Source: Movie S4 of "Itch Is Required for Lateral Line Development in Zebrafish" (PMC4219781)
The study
The authors use morpholinos to reduce expression of the two zebrafish itch genes, itcha and itchb, and examine the posterior lateral line, a sensory organ laid down by a group of about one hundred cells, the primordium, that travels along the body towards the tail.

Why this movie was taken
It is the rescue-test condition in a set of four (control, human ITCH mRNA alone, itchb morpholino, itchb morpholino plus human ITCH mRNA). The living, anaesthetised embryo, about 28 h after fertilization, received itchb morpholino and human ITCH mRNA, which the morpholino does not target; p53 morpholino was routinely co-injected to limit toxicity. Green is membrane-tethered EGFP under the claudinb promoter, which labels the primordium. Single panel; spinning-disk confocal stacks (1 µm steps) assembled into one image per time point. Stated: one image every 3 min for 60 min; the file has only 16 frames, so the exact interval is uncertain. No clock or scale bar.

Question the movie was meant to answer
How do the primordium and its cells behave over time when human ITCH mRNA is supplied together with the itchb morpholino?

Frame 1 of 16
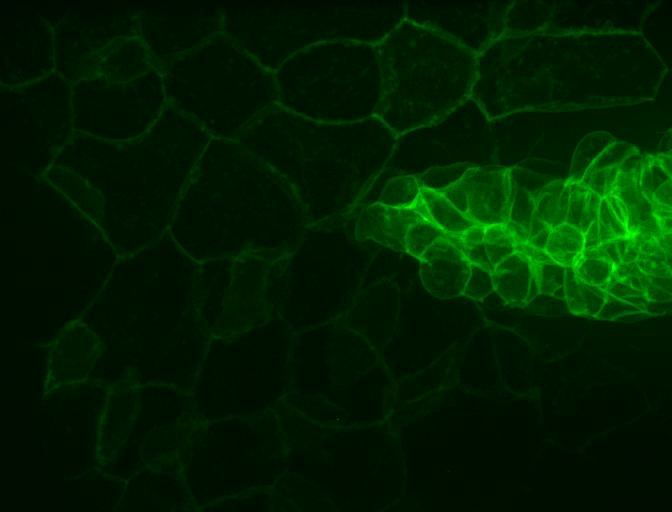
The posterior lateral line primordium is a cohesive group of epithelial cells that normally crawls tailward beneath the skin, following the chemokine Cxcl12a. From other work, leading cells sense it through Cxcr4b, while trailing cells express the scavenger receptor Cxcr7b (Ackr3b), so the group makes its own gradient. Wnt signalling maintains the flatter leading cells, and Fgf signalling organises followers into apically constricted rosettes, which are deposited as neuromasts.

Itch adds ubiquitin to target proteins and, in mammalian cells, sends CXCR4 for lysosomal degradation, so its loss could plausibly disturb guidance. Human ITCH mRNA escapes the itchb morpholino, so this embryo tests whether restored Itch protein supports normal migration; the matching morphant and control movies are needed to judge that.

At the start, the primordium is a continuous mass whose membrane-tethered EGFP outlines closely packed cells. Its tapered end is probably the front, since no chain of deposited cells extends beyond it, though motion must confirm this. Several cells along one flank are strikingly rounded yet still attached; they may be preparing to divide or have weakened adhesion, which one frame cannot distinguish. Membranes converge more densely farther back, perhaps where rosettes are forming. The large, faintly outlined polygonal cells are overlying skin, a useful reference for movement.

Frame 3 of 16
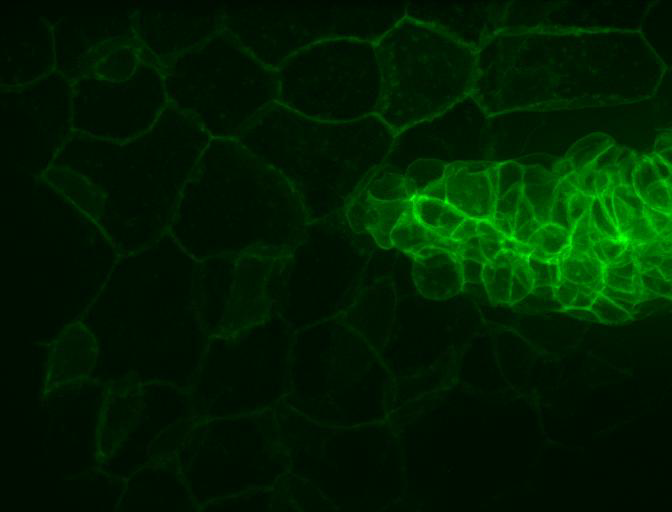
The primordium is migrating as one body towards its tapered end, confirming that end as the leading edge. Against skin cells that hold still, the front membranes, the flank cells and the bright membrane focus farther back all shift forward by a similar small distance, a fraction of a cell diameter. Such matched movement suggests that cell-cell adhesion transmits traction through the group, so followers neither lag nor detach. Thin, lobed membranes extend at the tip, probably protrusions of leading cells gripping the tissue ahead.

The membrane focus persists, with elongated cells converging on it. This strengthens the idea that apical constriction is maintaining a rosette there.

The rounded flank cells stay attached as they advance, which argues against simple shedding. One now has a bright membrane line across its middle, possibly a new boundary between daughters, though overlapping neighbours in the projected stack could produce it. Itch-morphant cells given human ITCH mRNA can thus move together, but rescue cannot be judged without the other conditions.

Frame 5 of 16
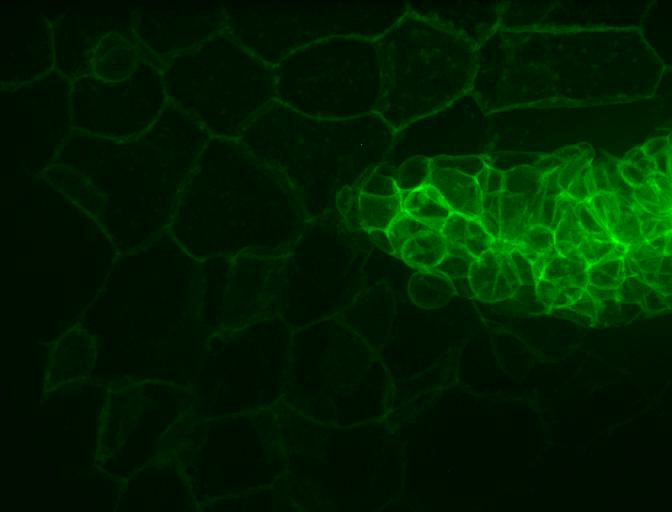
The primordium keeps creeping tailward as a cohesive group while individual cells change shape inside it. At the tip, a thin membrane extends first and then holds its position as the cells just behind move up, which suggests leading cells grip the tissue ahead before the body follows. The two membrane foci also move forward, the rear one perhaps slightly less, so the group may be stretching a little. Both keep elongated cells converging on them, which supports lasting apical constriction.

The foremost rounded flank cell now bulges farther out but remains attached, and a cell just inside it has become rounder. Either could be rounding for mitosis, when cortical tension rises and adhesion is remodelled, but local loosening is also possible; neither has divided. The membrane line I suggested might separate daughters now looks more like one of several neighbouring membranes fanning from the front focus behind that cell, so division there is less likely.

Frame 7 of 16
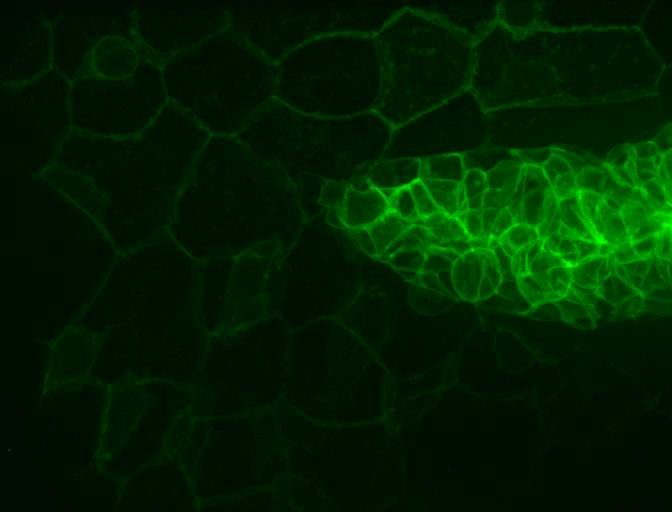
The primordium continues tailward, and the two rosette foci now advance by about the same distance, so the stretching I suggested earlier was not sustained. Adhesion still seems to spread traction through the group. The leading cells have extended thin membrane processes over new ground, and a cell just behind them has gone from angular to round, as in mitotic entry, though no division is visible.

The foremost rounded flank cell has barely moved relative to the skin while the primordium slides past it, and its claudinb-EGFP outline has faded. It has probably lost mechanical coupling, which weakens my earlier argument against shedding; sinking out of focus could explain the fading but not the lag. Death or extrusion is possible, but no fragments are visible. By contrast, the larger round flank cell beside the front rosette travels with the group. The cell that had rounded inside the flank is now replaced by smaller, flatter outlines, consistent with division or simple reshaping.

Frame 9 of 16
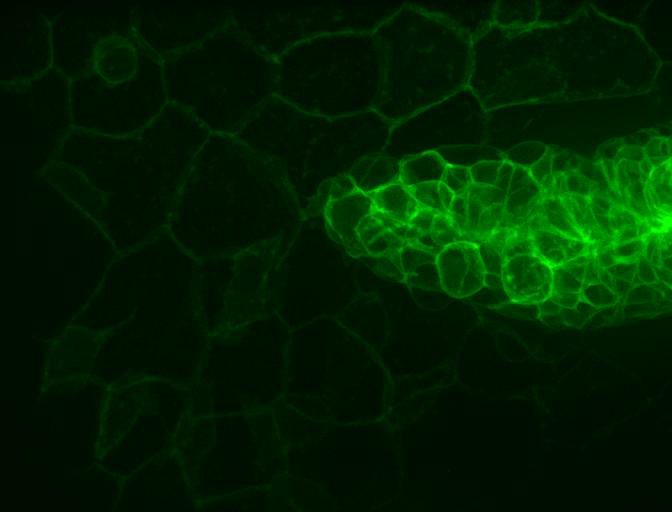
The primordium advances while the cells at its front catch up with ground already claimed. Against the still skin cells, the tip membranes reach little farther, but the round cell behind them and the flank cells move up by similar amounts, leaving the front blunter. This again fits protrusion first and body movement second.

The foremost rosette focus has lost definition, perhaps because its apices are reorganising or because overlying cells hide it in the projection. The next focus back keeps pace, and a very bright one is entering view behind it; elongated cells converge on both, so apical constriction appears to persist there. From here I call these two the front and rear rosettes.

Two round flank cells now stand out. The one I had followed beside the old foremost focus has narrowed slightly into an oval, without dividing. A second, behind it and beside the present front rosette, has become a sharply outlined sphere with bright membrane-EGFP spots that may be internal vesicles or folds of its surface. Mitotic rounding is the better reading, because spheres with similar internal membrane go on to divide in the companion control embryo; early apoptosis or stress is not excluded, and I see no cleavage furrow or fragments.

The fainter cell left outside the flank stays in place as the group passes, which supports lost coupling without showing its fate.

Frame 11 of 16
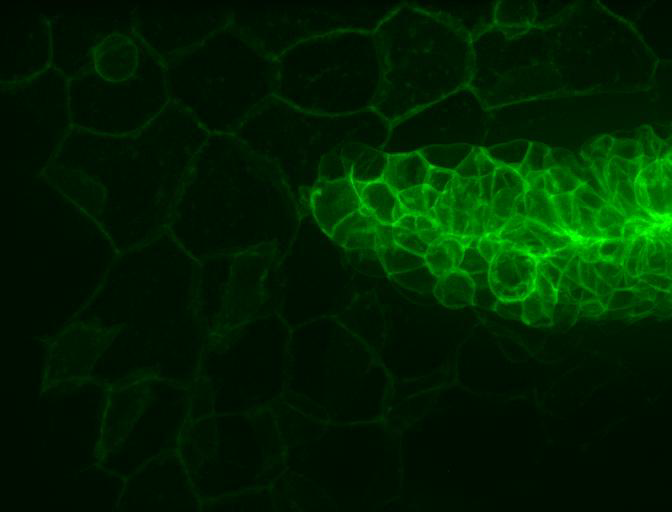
One flank cell has probably divided while the primordium kept moving, so proliferation and migration are running side by side. The rounded cell ahead of the front rosette, which I described as an oval, became two smaller round cells within one frame (frame 10), and they are still pressed together, with membrane-EGFP marking the contact between them. Mitosis fits this well: the oval was probably an elongating late-mitotic cell, and the daughters separate mainly across the migration axis and travel with their neighbours. Without a chromosome marker, uncovering of a second cell by the projection cannot be fully excluded.

The spotted sphere beside the front rosette has not divided. Its membrane signal now forms a thick or double rim with bright patches inside, which could mean internalised membrane, surface folding, an overlapping neighbour or, less likely, early death.

The tip, sphere and front rosette focus advance by similar distances, so coupling holds. The front focus is about a tenth brighter, but it has fluctuated that much before, so this is no evidence of stronger constriction. A membrane strand now runs from it towards the rear rosette, perhaps where neighbouring apices meet. The faded cell outside the flank can no longer be followed clearly.

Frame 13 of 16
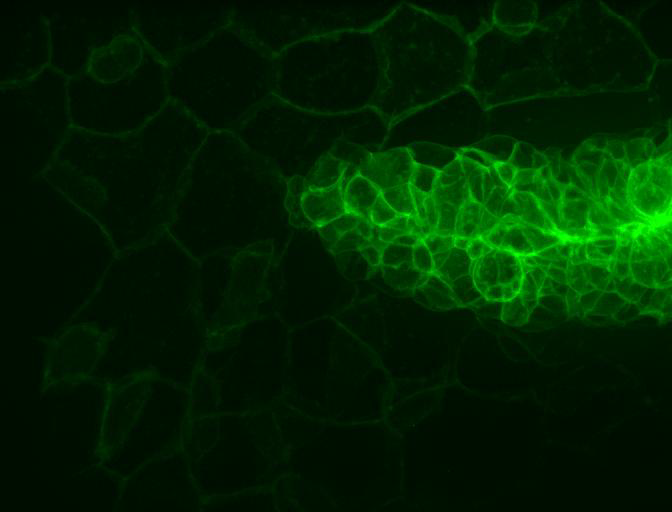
The two probable daughter cells in the flank have fitted back into the primordium. Their round outlines flatten quickly, the outer into a broad, angular cell and the inner into a narrow oval, and the flank edge becomes smooth. This supports division followed by loss of mitotic tension and renewed adhesion, rather than cells being shed.

Migration continues: leading cells push a thin, lobed membrane onto new ground, while the spotted sphere and front rosette focus move forward by similar amounts. The sphere still has not divided, and its membrane-EGFP now outlines small compartments just inside the rim. Large vesicles, surface blebs or overlapping neighbours could explain this. Prolonged rounding with inner membranes does not argue against mitosis: in the companion control and ITCH-mRNA embryos such spheres last about six to nine frames and then divide. It has not fragmented or lost its place. Another large round cell, carried in from the edge of the view, now stands out beside the rear rosette and may also be in mitosis.

In the skin, a previously round cell has abruptly elongated and become indented, suggesting the start of cytokinesis, though separate daughters are not yet visible. Division there would be independent of primordium movement.

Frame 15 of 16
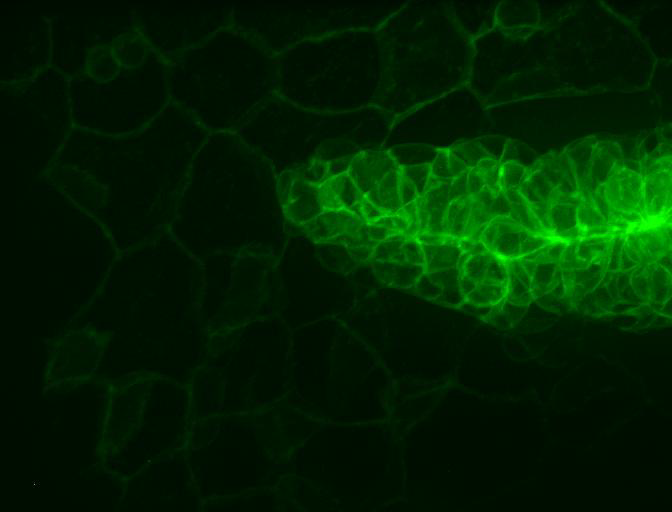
The skin cell has completed cytokinesis: its indented outline resolved within one frame (frame 14) into two equal, touching round daughters. This confirms the division suspected earlier. Their small size alone does not place them in a different skin layer, because a mitotic cell shrinks its footprint as it rounds; but a second round skin cell nearby, still undivided, is crossed by an uninterrupted polygonal border, so some of these cells probably lie at another depth.

The primordium keeps moving tailward. A rounded cell outline now fills the tip, where only thin, lobed membrane had reached, consistent with a leading cell drawing its body into its protrusion. The spotted sphere and front rosette focus advance in step with the tip, so coupling persists and both rosettes keep their converging membranes.

In the sphere, membrane-EGFP now crosses the middle, splitting it into two main compartments. This could be late cleavage, but no outer furrow is clear and large vesicles would look similar. Farther forward in the same flank, another rounded outline has formed, also crossed by a membrane. The large round cell beside the rear rosette has given way to two bodies side by side along the migration axis with a bright membrane between them, a good candidate for division. Two small round outlines share a bright contact in the opposite flank. All outlines soften in this frame, however, so these last two remain uncertain.

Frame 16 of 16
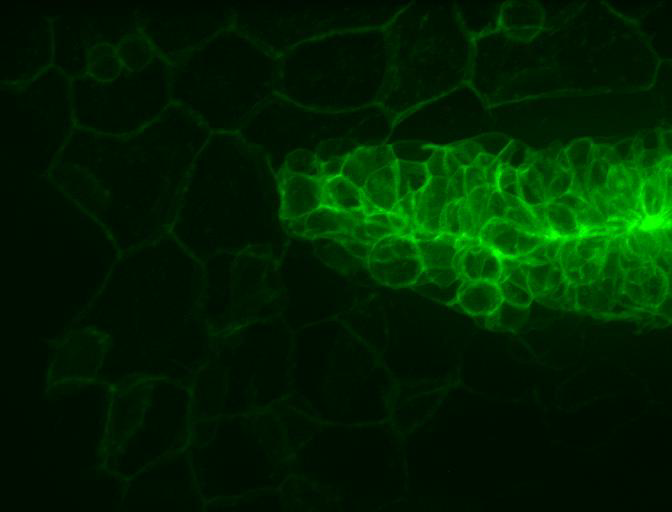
The spotted sphere beside the front rosette has probably divided. Its two compartments have become two rounded cells, pressed together across the migration axis and each ringed by membrane-EGFP, and the outer one now bulges into the flank. Their combined length exceeds the old sphere's diameter, as expected when a mitotic cell elongates and cleaves. This makes my earlier alternative of stress or early death less likely, although thin membranes still cross the inner cell and the picture remains softer than it was two frames ago. The round cell farther forward in the flank keeps its shape; it may be in mitosis, but it has not divided and the membrane across it could belong to a neighbour.

The primordium gains only slightly on the skin, with both rosette foci keeping pace. The skin daughters remain round and touching.

Across the movie, this itchb-morphant primordium with human ITCH mRNA migrates cohesively, maintains rosettes and apparently keeps proliferating. In the companion movies the control moves farther in the same number of frames, while the itchb-morphant front does not advance. That fits at least partial rescue in this embryo, but one embryo per condition cannot establish it.

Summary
The primordium is a cohesive epithelial group: leading cells extend protrusions, and adhesion appears to carry the followers along. Using the stated 3 min interval (the true spacing may be longer), it moved tailward by about one and a half to two rounded-cell diameters from frame 1 to 16 (0–45 min), while skin cells stayed nearly still. Thin membranes usually reached ahead first, and cell bodies then filled them.

Cells converged on bright membrane foci, consistent with apical constriction in rosettes. The foremost focus of frame 5 (12 min) became indistinct by frame 9 (24 min), as a very bright rear one came into view; the focus between them can be followed throughout.

One flank cell lagged and faded by frames 7–9 (18–24 min). Two others probably divided, seen at frames 10 (27 min) and 16 (45 min), and a large round cell beside the rear rosette may have divided at frame 15 (42 min). A skin cell had divided by frame 14 (39 min).

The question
With itchb morpholino and human ITCH mRNA together, the primordium migrates tailward as one body, keeps a rosette focus that can be followed from frame 1 to 16, and contains cells that round up, probably divide and stay attached. Frames 1, 5, 9, 13 and 16 show the advance. Frames 9–13 show one probable division with reintegration, and frames 9–16 the other. One cell is apparently left behind in frames 5–9.

The companion movies give context, assuming equal magnification and frame spacing. In 16 frames the control and the ITCH-mRNA-only primordia moved about two to two and a half rounded-cell diameters relative to the skin. The front of the itchb morphant, filmed slightly later at 30 h, did not advance and had small round membrane bodies around it, which this embryo lacks. This embryo therefore resembles the migrating embryos far more than the stalled one, though it moved somewhat less than either. That fits at least partial rescue, but with one embryo per condition it is an illustration: replicates and measured speeds and division rates are needed. Projection, softer outlines from frame 15 and a rear outside the field limit what can be said about single cells.

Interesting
First, the sphere stayed strikingly round from frame 9 to 15 before probably dividing, and the skin cell was round from about frame 5 to 12 before dividing. This is not special to this embryo: in the control and ITCH-mRNA movies, spheres with similar inner membranes last about six to nine frames and then become two cells, and skin cells also divide in the control and the morphant. Both clearer flank divisions here separated daughters across the migration axis, but two in the ITCH-mRNA embryo lie mainly along it, so I see no fixed orientation. Histone-RFP imaging across all four conditions would time and orient divisions.

Second, a rounded flank cell lost step with the group and faded without visible fragments. I am fairly sure it lagged, but unsure whether it detached, died or sank. Mosaic labelling, a caspase reporter and full z-stacks would distinguish these.

Third, the foremost focus faded while, from frame 11, bright membrane came to link the two posterior foci. Those foci kept a nearly constant spacing in frames 12–16, so they were not visibly merging. In other work, slowing the leading cells can fuse rosettes and slowing the trailing cells can split them [PMC12190344], so such links may reflect tension along the group; focus could also explain them. My confidence is low to moderate. ZO-1 labelling with three-dimensional imaging, and an Fgf inhibitor, would test this.

